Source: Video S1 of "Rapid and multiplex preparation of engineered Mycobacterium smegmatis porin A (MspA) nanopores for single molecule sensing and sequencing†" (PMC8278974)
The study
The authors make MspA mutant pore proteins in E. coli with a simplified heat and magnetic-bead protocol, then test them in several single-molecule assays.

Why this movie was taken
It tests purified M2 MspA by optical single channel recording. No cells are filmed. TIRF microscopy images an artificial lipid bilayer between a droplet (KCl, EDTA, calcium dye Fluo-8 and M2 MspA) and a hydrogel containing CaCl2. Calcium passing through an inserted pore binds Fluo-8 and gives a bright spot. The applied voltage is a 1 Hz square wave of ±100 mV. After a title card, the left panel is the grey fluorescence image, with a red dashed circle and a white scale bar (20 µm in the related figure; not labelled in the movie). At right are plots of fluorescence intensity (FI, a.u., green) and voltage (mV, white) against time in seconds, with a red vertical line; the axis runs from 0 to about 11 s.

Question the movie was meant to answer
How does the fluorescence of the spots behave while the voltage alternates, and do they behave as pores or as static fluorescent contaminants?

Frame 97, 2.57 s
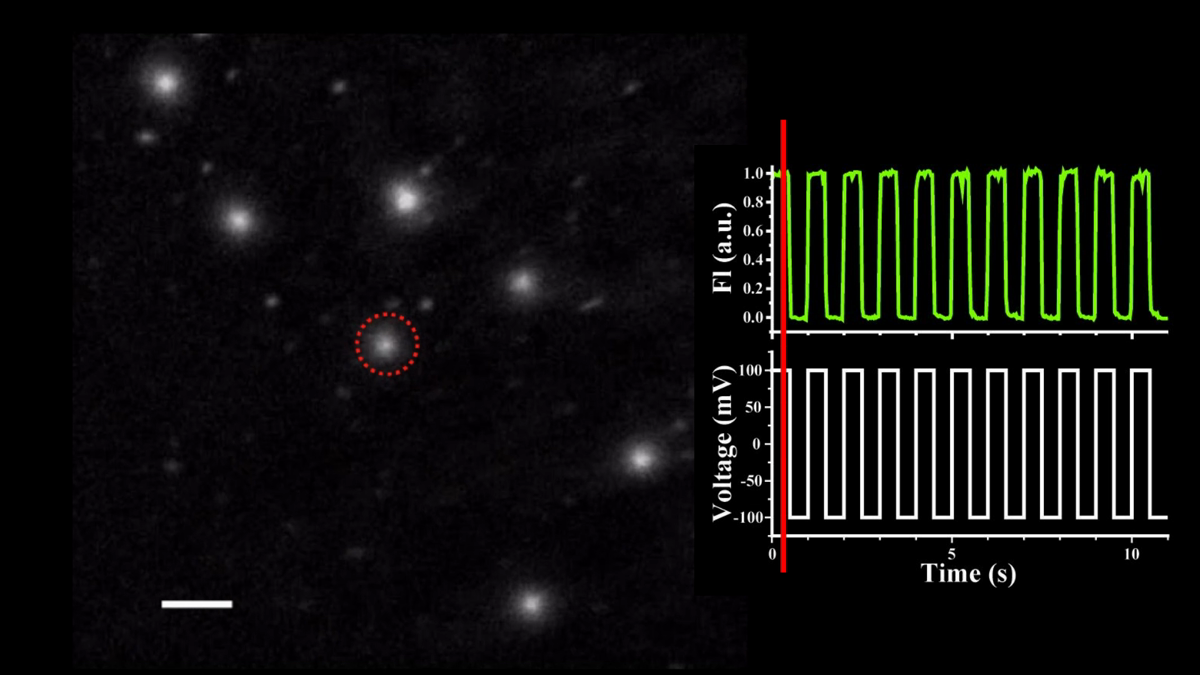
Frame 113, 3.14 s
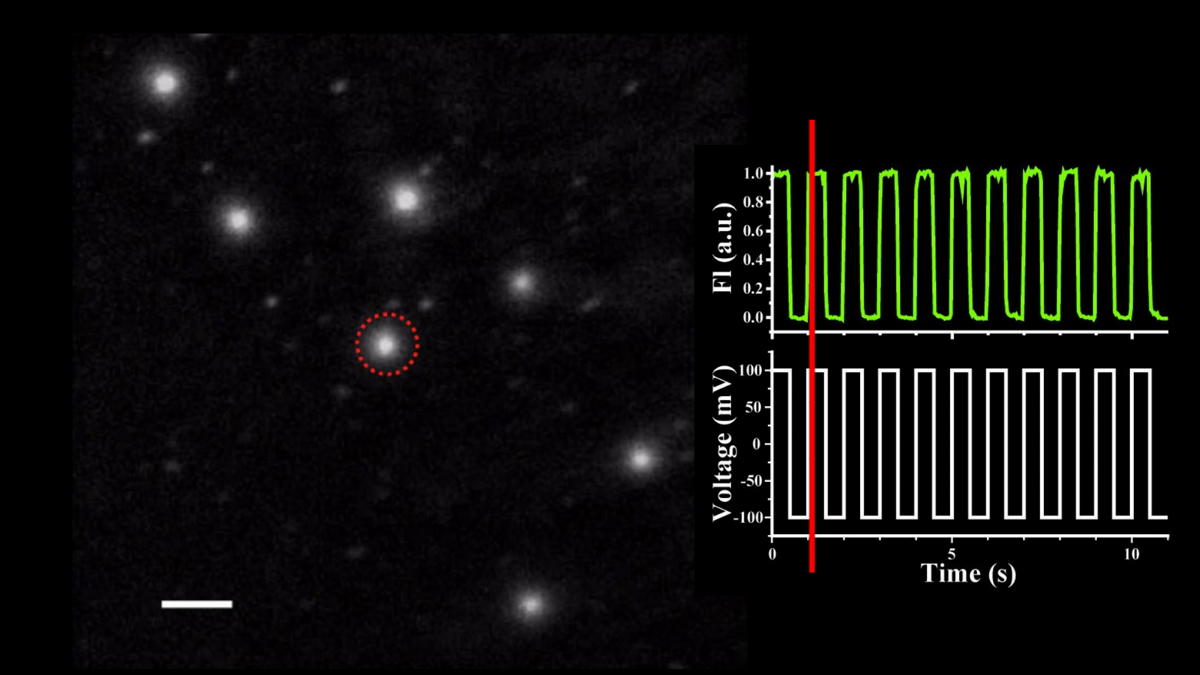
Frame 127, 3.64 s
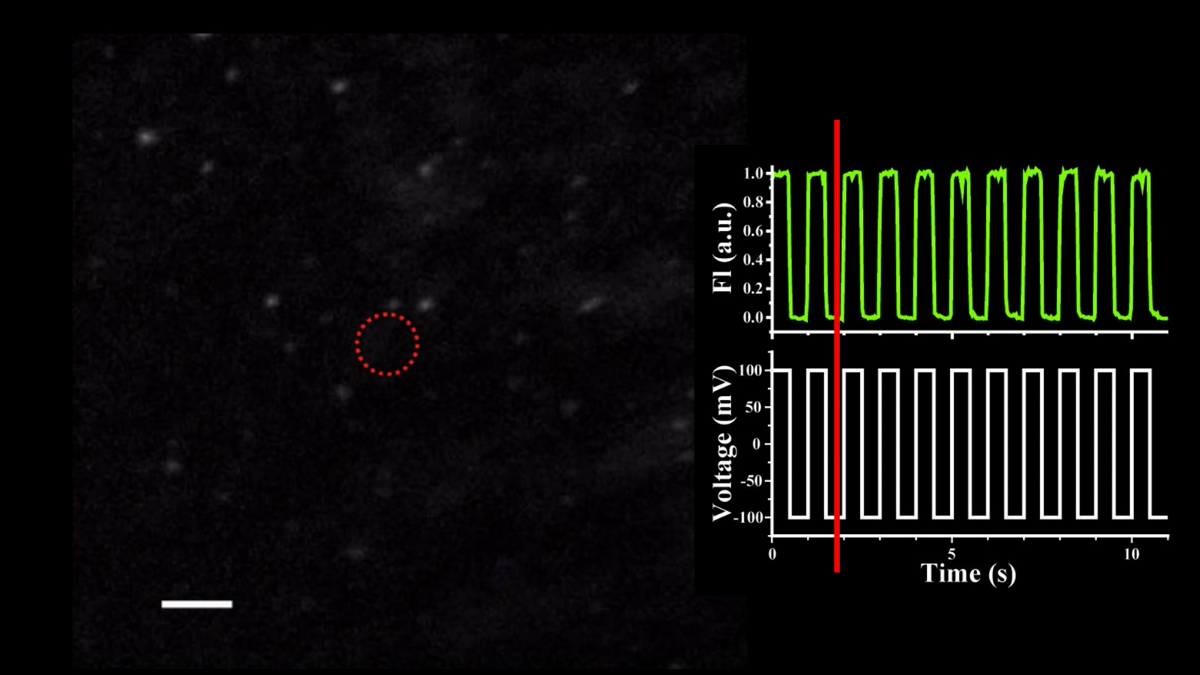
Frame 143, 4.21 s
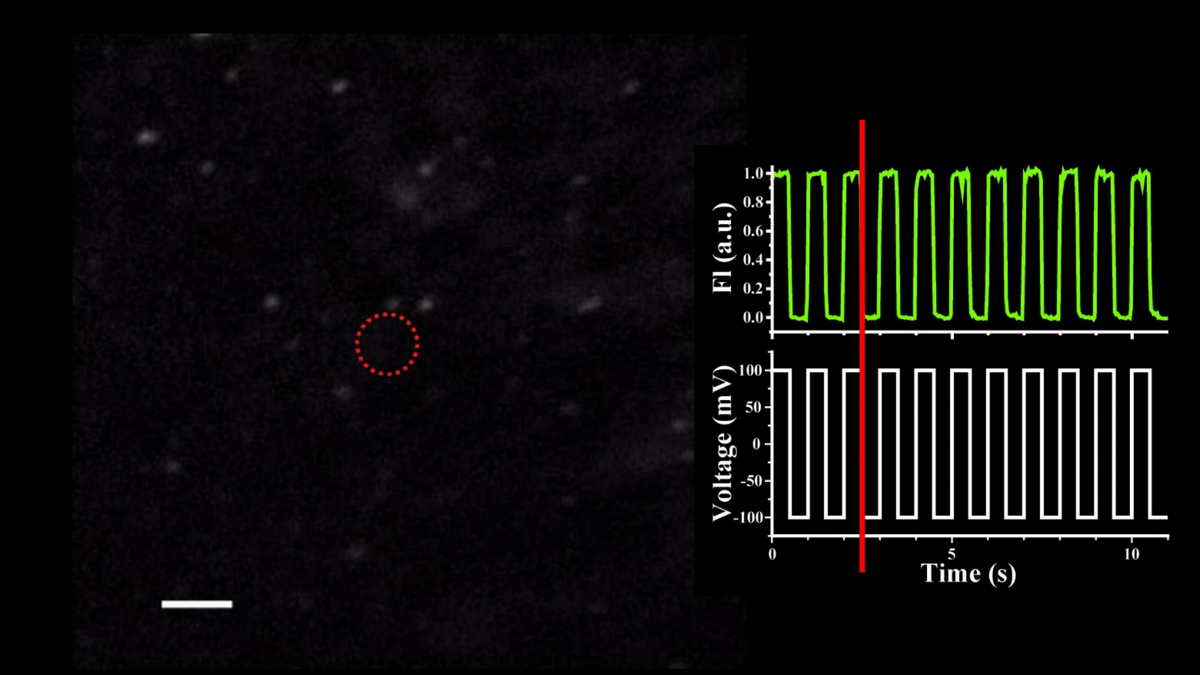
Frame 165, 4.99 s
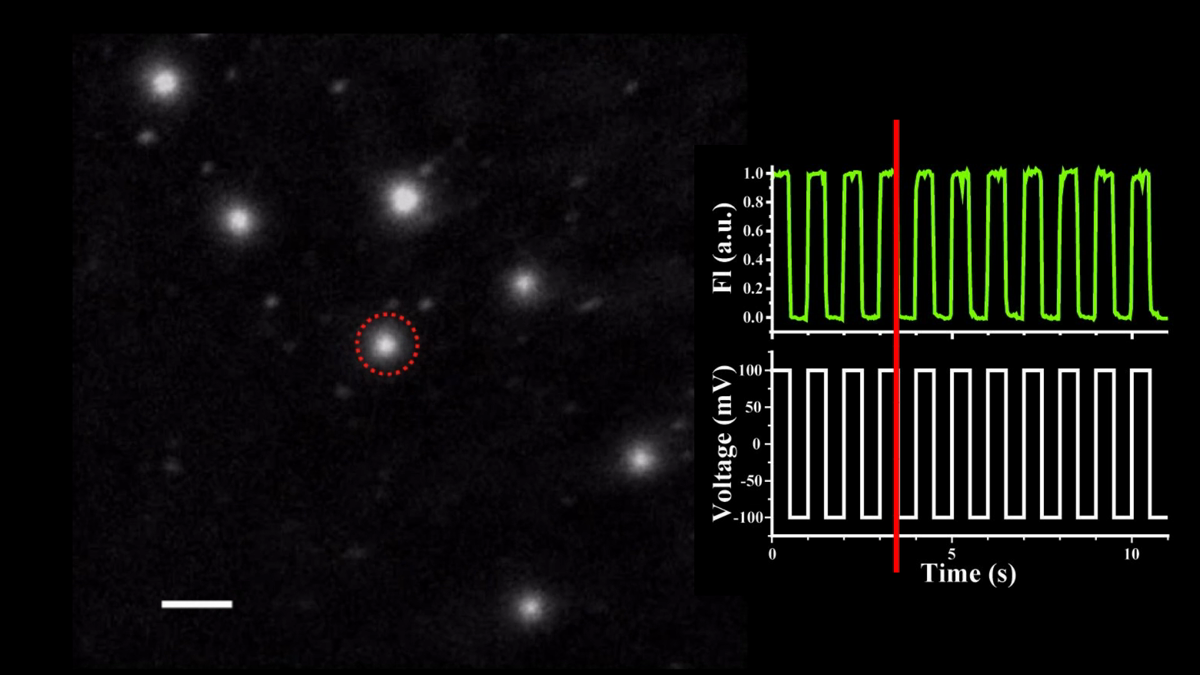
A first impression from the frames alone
The circled pore seems to revisit the same reduced flux level, first briefly and later for many cycles. Seen: early in the second round the circled site loses about a quarter of its glow for about two frames and recovers while its neighbours hold. At the end of the sixth round it again drops by about a quarter, and this level survives several negative phases (frames 224, 253, 268). In the eleventh round it falls further, to less than half its original glow, then returns to the three-quarter level in the last lit frame without a voltage reversal. It is also low in frame 97, but a shared shutdown confounds that frame. Inference: similar early and late levels suggest a discrete, recurring substate or partial block with very different lifetimes, not bleaching or simple loss of one of several overlapping pores. Persistence across -100 mV also argues against a loosely bound anionic blocker that reverse voltage would expel. Only a few levels at one site are seen, so coincidence is possible.

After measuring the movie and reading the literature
A single glowing pore spot dims in steps
One spot, which glows as calcium passes through a pore, dropped to about 70% of its brightness for four voltage cycles and then to about 40%, although the trace plotted beside it shows constant full brightness.

Each bright spot is taken to be calcium entering through a pore at +100 mV. A pore that stays open should glow equally in every lit half-cycle. The circled one does not: six phases are full, four are at about 70%, one is at about 40%. 

Two limits come first. No current was recorded, so cause and pore number are untested. And persistence through -100 mV is not a general property: a low level at the end of a lit phase was still there at the next in 4 of 4 cases at the circled site and 6 of 8 at site B, but in only 1 of 10 at the other five sites together.

The levels are real. Within the plateau the spread is 1.3-2.2 units around 69, and separate levels fit much better than a single broad one. The uncompressed rim of the spot gives the same picture. Neighbours A and C stay full in cycle 7, the step falls in a frame where four neighbours are fully lit, and sites step independently (18 coincidences, 20.8 expected).

The title claim is weaker. The brief early dip is one full-depth frame, 112, after an intermediate one. It equals the plateau in absolute units, but only one of four dip frames at this site does so, the baseline had changed in between, a complete closure for a quarter of an exposure would look identical, and 17 of 104 dip frames elsewhere fall in the same band. The recovery in frame 321 is real, but in a shutdown frame its level is only known to lie between about 67 and 100.

Reversible partial gating is my preferred account, about even odds. MspA closes at such voltages, and OmpF shows partial states with long memory. A group of pores is the main rival: the first drop fits loss of one of three, and the spot moved slightly around that time; yet the cycle 11 level excludes one third, and spot shape is unchanged. A blocker is not excluded, since dark phases cannot be read.

The paper reports only synchrony with voltage. Its legend assigns the plotted trace to the circled pore, but that trace is flat in 11 of 11 phases and matches neither this site nor, convincingly, another. The reason is unknown. The paper's conclusion that spots follow voltage stands. Simultaneous current from one pore would decide.

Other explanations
1) Several pores under one spot, closing separately (about 20%). For: the plateau/pre-step ratio includes 2/3; site B rim gives about 80:55:24; the circled centroid moves about 0.9 px around cycles 5-7, with the change of baseline and the step. Against: the cycle 11 ratio 0.39-0.42 excludes 1/3, B's lowest is about 0.29; radial shape unchanged; sites A, D and F move by about 2-4 px on their own while the circled one does not split. Pure one-way loss is rejected by the rise in frame 321.
2) A lodged blocker (about 15%). A low level in 4 of 4 following phases argues against a loosely held one here, but dark phases cannot show leaving and return, and the 1-of-10 carry-over elsewhere is what blockers released by reversal, or voltage-reset gating, would give.
3) Local focus, height or dye change (about 10%). Against: sharp step, same shape, steady neighbours. For: small site movement at cycles 5-7.
4) Display, compression or uneven resampling (about 5%): peaks are compressed and the movie runs unevenly, but the rim agrees and these cannot choose one site.
5) Bleaching: rejected.

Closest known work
Nearest, PMC3377714 (opened, passages): about 100 M1 MspA pores; about 12% close at -50 mV, current decays at +40 mV. Same: MspA closing at such voltages. Differs: ensemble current, M1 mutant, no single-site partial levels in the passages read. 
PMC10706840 (opened, passages): OmpF, multiple residual conductances, memory of hundreds of seconds or more. Same: partial states that outlast voltage change. Differs: trimeric, other protein, current, 150 mV. 
What is left as new: an optical example of lasting partial levels at 2 of 7 presumed M2 MspA sites, cause unproved.
PMC10418385 (opened, passages): review of beta-barrel gating and substates. PMC13721976 (opened, passages): M2 MspA structure; no gating data found by the words searched. PMC10086847 (opened, passages): oSCR in droplet bilayers, perfringolysin O assembly, no partial closing in the passages read. PMC6386941 (not opened, abstract only): lipid effects on OmpF closure. The cited oSCR method paper (ref. 27) was not found.

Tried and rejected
Bleaching or lamp drift; centre saturation as source of the levels (rim agrees); shared shutdown as cause of frame 208; spot-width change; shared frame-wise events between sites (18 seen, 20.8 expected, p = 0.93); strict equal-pore 3:2:1 loss (1/3 excluded, and level rises); plotted trace as per-cycle normalised or cycle-shifted data; one-frame match as proof of a recurring state; general persistence through -100 mV (only 1 of 10 at five sites).

